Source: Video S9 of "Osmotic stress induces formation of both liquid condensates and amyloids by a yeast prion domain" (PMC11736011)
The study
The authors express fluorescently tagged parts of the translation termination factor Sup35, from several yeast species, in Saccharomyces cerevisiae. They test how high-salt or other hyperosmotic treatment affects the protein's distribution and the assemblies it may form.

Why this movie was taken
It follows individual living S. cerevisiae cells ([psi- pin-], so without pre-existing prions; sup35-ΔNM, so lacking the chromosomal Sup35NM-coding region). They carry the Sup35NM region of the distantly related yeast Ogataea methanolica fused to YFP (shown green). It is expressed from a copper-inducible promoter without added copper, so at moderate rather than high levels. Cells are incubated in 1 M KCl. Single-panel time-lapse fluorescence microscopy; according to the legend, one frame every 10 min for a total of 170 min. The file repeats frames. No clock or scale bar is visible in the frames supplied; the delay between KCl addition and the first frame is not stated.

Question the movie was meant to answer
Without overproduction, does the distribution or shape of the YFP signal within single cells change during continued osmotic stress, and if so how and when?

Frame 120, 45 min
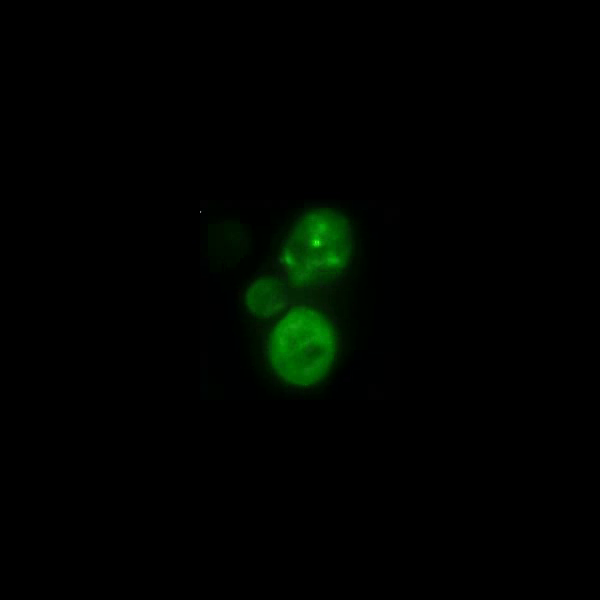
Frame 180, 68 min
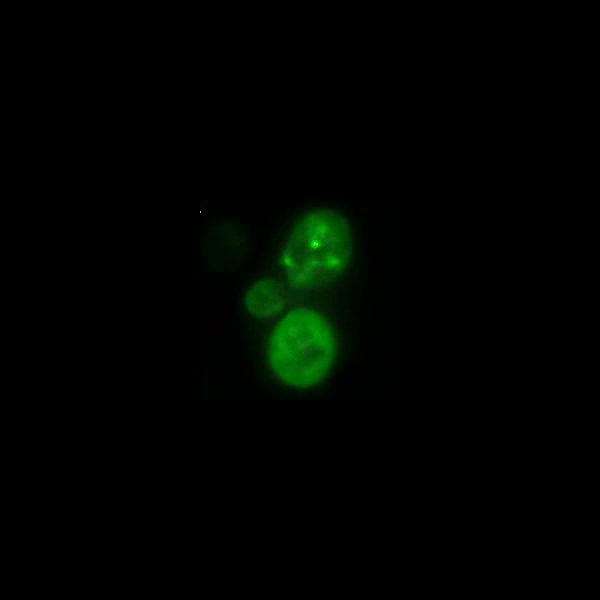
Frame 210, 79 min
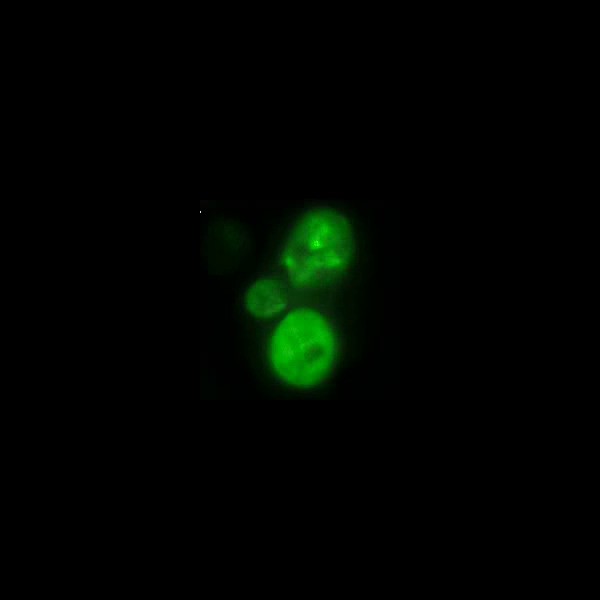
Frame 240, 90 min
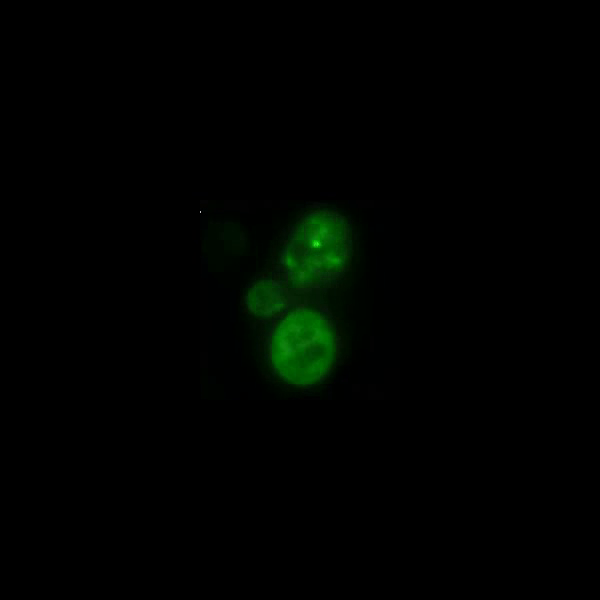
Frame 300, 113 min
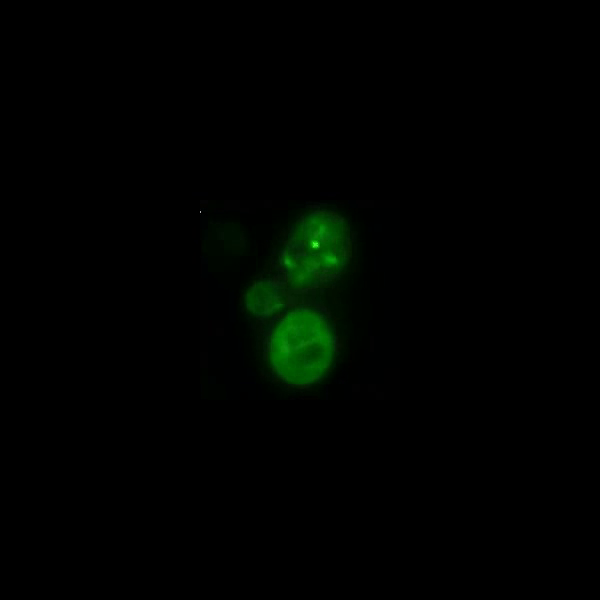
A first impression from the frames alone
The two persistent patches may be the side views of one ring or sheet that later appears as the lower part of the cup. Frames: from 45 min the left and lower right patches lie on opposite sides of the cell at nearly the same level, and soften and sharpen roughly together. At 147 min a broad band fills much of the gap as they lose distinctness. At 159-170 min a thin bright line crosses at about this level and turns up both flanks. Established: a ring cut by a focal plane looks like two opposite spots, and overproduced S. cerevisiae NM can form peripheral lines and rings. Inference: the structure seen late may have existed in partial form for over an hour, so the apparent sudden conversion would partly be its maturation or a change of view. The notes treat the two patches as separate sites.

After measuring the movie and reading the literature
Two early patches are probably not one ring
In one salt-stressed yeast cell, two bright protein patches stay near the same places for about 100 minutes before a cup of filaments appears, but they start at different times, sit poorly as the two edges of that cup, and match its bright parts no better than chance could give.

The deciding tests, a z-stack of this cell or bleaching one patch, cannot be run on this file. What follows rests on one cell in one plane.

The question was whether two bright patches in the upper cell, seen from 45 min, are two sides of one ring or sheet that later forms the base of a filament cup.

Much of the description holds. The file has 16 distinct images. From frame 120 to 389 two patches near (261,288) and (261,333) stay at nearly one level. Their contrast rises and falls together (r=0.90, nine images), more than with the central spot (0.47, 0.62), and simple focus controls do not remove this. At 147 min both fade and signal fills in below; at 159-170 min a thin line crosses at that level and turns up both flanks.

The ring reading fares less well. A left focus is already in the first image and drifts to the margin; the right site is nearly empty until about 39 min. The right patch lies about 13 pixels inside the edge, and the later right flank rises well outside it. Until 147 min the gap is about as bright as the neighbour's cytoplasm, apart from a faint spot. Likeness to the final cup is 0.21-0.42 before the patches and 0.34-0.47 after, though the measure recognises the cup at 159 min (0.86).

Two results go the other way: the co-variation, and a step in likeness to the 159-min image from 0.37-0.40 to 0.58. But when the pair is rotated about the cell centre, 5.6% and 12.5% of angles match the two late images as well or better. The right patch fits a bright late node; the left fits less well. So even the idea that the patches mark future filament sites is weak.

The late conversion is not merely a change of view: the central spot vanishes and diffuse signal halves, while the third cell keeps its shape.

In S6-S8, 0 of 12 selected cells kept an opposed pair for long, by eye and with clipped crops; some S7 cells showed short streaks one image before filaments.

Fig. 9C shows this cell at 0, 140 and 160 min, skipping the patch stage. Fig. S4B shows, in another cell, separate spots followed by a ring 10 min later. Foci that become rings or lines are known from 4D imaging.

Most likely these are separate accumulations (55%) or squeezed cytoplasm (25%); a hidden ring is about 15%. Cause and mechanism are untested. Interest is low.

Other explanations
1. Cytoplasm squeezed between dark, vacuole-like compartments; about 25%. FOR: dark areas near (250,300) and (273,330) border the patches; the early bridge follows the pale lobe down to (279,300), not the later base; the outline becomes angular. Shared thickness change would make both co-vary. AGAINST: patches reach 156% of the neighbour's mean; the left starts as a punctum. No vacuole or brightfield channel, so untested.
2. One ring or sheet from 45 min, cut by focus (first reader); about 15%. FOR: equal level, co-variation, step in similarity to the 159-min image. Fig. S4B shows an (NM)Om cell with three spots at 20 min and a ring at 30 min, which could itself be read as a partly seen ring. AGAINST: onset not shared, right patch well inside the margin, weak bridge, no clear gain in likeness to the final cup. Methods name a BX41 for time-lapse, probably widefield, where an edge-on ring should leave a visible line (inference).
3. The late change is only focus or view; under 5%. AGAINST: central spot peak falls 242 to 103 to 63, cell body 66 to 33, small neighbour 57 to 17, while the third cell keeps its shape and falls 116 to 74. Cell damage may contribute; it is untested.
4. Exposure or display change: explains the 79-min jump (neighbour mean 157 against about 94-116), not the patches.

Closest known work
PMC5427932 (opened, passages) is nearest: 4D imaging of S. cerevisiae Sup35PrD-GFP overproduced in [PIN+] cells. A single focus grows into a ring from two ends; several foci form several lines, or coalesce into one line. Same: foci first, rings or lines later. Differs: protein, no KCl, overproduction, [PIN+], z-stacks.
PMC4287349 (opened, passages): dots, then peripheral rings and lines, then internal rings. Differs: hours to days, [PIN+], overproduction.
PMC3098188 (search result only): rings in [PIN+] cells.
PMC11736011 (source, opened): condensate-to-filament conversion, Figs 9 and S4.
Left as new: only one cell at moderate expression whose two patches stay put for about 100 min before conversion.

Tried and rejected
- Co-variation as proof of one body: rejected, since shared thickness, focus or vacuole change gives the same, with only nine images.
- Template match to the 159-min image looked supportive (0.37-0.40 to 0.58) but the 170-min cup gave no clear step.
- Patches as preformed sites of the cup: weakened by the rotation test. Neighbouring angles are not independent, and some rotated points may leave the cell, which would flatter the match.
- S1 and S2 as z-tests: they show 5-min S. cerevisiae condensates only.
- A check returned no output and was rerun as a check. A search on osmotic deformation of yeast cytoplasm found nothing useful.

